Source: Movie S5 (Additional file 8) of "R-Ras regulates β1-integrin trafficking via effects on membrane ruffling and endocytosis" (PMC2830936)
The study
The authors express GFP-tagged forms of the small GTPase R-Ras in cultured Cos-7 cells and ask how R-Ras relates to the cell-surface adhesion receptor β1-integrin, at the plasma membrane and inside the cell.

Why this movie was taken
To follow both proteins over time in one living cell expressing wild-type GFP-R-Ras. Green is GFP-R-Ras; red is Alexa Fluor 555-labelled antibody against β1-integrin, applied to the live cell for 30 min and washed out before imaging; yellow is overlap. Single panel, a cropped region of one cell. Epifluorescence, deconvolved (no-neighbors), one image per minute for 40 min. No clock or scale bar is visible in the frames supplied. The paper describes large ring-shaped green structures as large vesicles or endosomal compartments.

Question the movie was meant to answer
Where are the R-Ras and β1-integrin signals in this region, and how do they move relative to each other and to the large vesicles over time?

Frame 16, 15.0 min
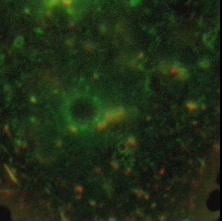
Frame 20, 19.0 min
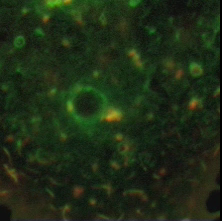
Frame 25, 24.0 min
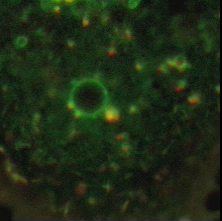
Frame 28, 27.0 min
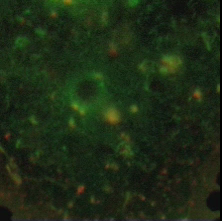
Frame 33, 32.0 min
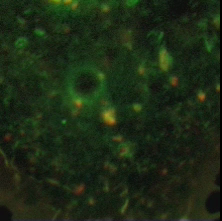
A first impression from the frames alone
The large vesicle appears to run into an endosome that was already parked in its path, and the endosome then flattens onto its rim. Frames: a small R-Ras-rich punctum with some integrin is visible ahead of the vesicle from about 15 min and barely changes position in the cell. The vesicle advances and its rim reaches the punctum at about 24 to 26 min. From 27 to 33 min the punctum still lies near its old position, now against the rim, as the vesicle's leading edge passes it. It then flattens and fades into the rim by 37 min. My notes described endosomes arriving at the vesicle and mentioned this patch only late. Inference: some contacts are made by movement of the vesicle, so part of the apparent docking may be collision with fixed endosomes. The slow flattening is also the best candidate for local membrane incorporation, although integrin does not visibly spread round the rim.

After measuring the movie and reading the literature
A moving vesicle reaches a waiting endosome
In one cell, one vesicle about 5 µm wide slid inward and came up against one small integrin-carrying endosome that had stayed still, so this apparent contact came from the vesicle's own movement; the integrin then remained a patch on one side, with no spread around the rim detected.

Two things cannot be tested here: whether the membranes touch in depth, and whether they become continuous. There is no z-stack, no photoactivation and no second cell. What can be tested is which partner moved, and in one event of one vesicle the answer is clear.

A small spot carrying R-Ras and some integrin sits just inward of the vesicle from about 15 min. From 15 to 23 min it hardly moves while the vesicle centre travels 11 px; to 29 min the vesicle travels 26 px and the spot about 3. Along the line of contact the spot contributes -3.6 px and the vesicle +16.2. The kymograph shows a flat line crossed by a moving rim. A fixed landmark, the bright cluster and another endosome rule out drift, and replacement by an unrelated spot before contact is unlikely.

Contact is later than stated. At 24-26 min the spot's centre is still about 5 px outside the rim; it abuts at 28-29 min, during a focus excursion. It lies off the vesicle's equator, so overlap without touching remains a strong rival. Co-motion afterwards is modest evidence for contact: r = 0.70 on each axis, from only seven steps, with p near 0.045. The spot also shifts a few pixels relative to the vesicle.

The reported fading by 37 min is wrong. The red patch brightens and widens to 37 min, and weakens only in the last two frames, when green falls too. A second orange body nearby at 34 min may account for some of the gain. No red rise is seen on the free arc. This agrees with the authors' 'discrete patches' and gives no support for membrane mixing.

How common such encounters are is unknown. My automatic count found only this one, but it missed carrier arrivals that Fig. 6B-C shows, so no fraction can be given. A weaker second case was lost and is not counted. The full-view movie is the same acquisition, and the other three opened files cannot test it.

The paper describes carriers going to the vesicle and later budding; the text and figures I checked do not discuss the vesicle's own movement. The cluster marked as budding in Fig. 6D is nearly fixed while the vesicle leaves it. Endosome collisions are documented far better in three dimensions, and inward macropinosome movement is known. This is an ordinary kind of event and a useful caution for reading this movie.

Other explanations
1. Overlap in projection at different depths, without contact. For: widefield with no-neighbors deconvolution; punctum sharp when the ring equator is blurred. Against: gap 0.1-1.6 px for frames 30-39 and weak co-motion. About 40%.
2. The endosome moved to the vesicle (usual docking). Against: it contributed -3.6 px of closing, the vesicle +16.2; flat kymograph. About 5%. This concerns this spot only; the authors' carriers at 4-6 and 8-12 min do move in.
3. Another punctum took its place or was added. Against replacement before contact: continuous track, low chance density, about 10%. Addition after contact by the orange body is quite possible, about 40%: the red sum nearly doubles.
4. Drift of cell or stage. Against: fixed landmark and cluster. Under 3%.
5. The late fade is focus, not incorporation. For: red and green fall together in frames 39-40. About 60%.

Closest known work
Nearest opened: PMC10397212 (passages), lattice light-sheet tracking of inter-endosomal collisions that lead to conversion or fusion. Same: endosomes meeting by collision. Different: small APPL1/EEA1 endosomes, 3D, many events, no integrin or R-Ras. PMC2830936 (source, opened): same movie; trafficking to the vesicle and discrete integrin patches. PMC8590015 (passages): macropinosomes are pushed inward as they lose their actin coat; same inward motion of a large vesicle, no encounter with a still endosome described in the passages read. PMC514490 and PMC4973667 (not opened; search abstracts): macropinosome identity and maturation. Checks gave nothing closer. Left as new: one measured case in which a large R-Ras vesicle supplied the movement toward an integrin endosome.

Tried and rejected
Bottom-right and cluster-region cross-correlation as drift references: rejected, they changed shape or wandered. First ring centres were refined by circle fitting. Raw nearest-spot tracking jumped to rim maxima in frames 17-27, so the radial ring profile was subtracted. Punctum positions in frames 13-15 and 39-40 are not trusted. The landmark track 'orange upper' wandered and was not used. Fine-structure variance as a focus gauge gave weak support. Automatic count of all contacts: found 1 but missed visible carrier arrivals, so not usable as a fraction. Second event near (87,87): not counted. Red spreading round the rim: none found, though the same profile detects the patch at 11-19 units.

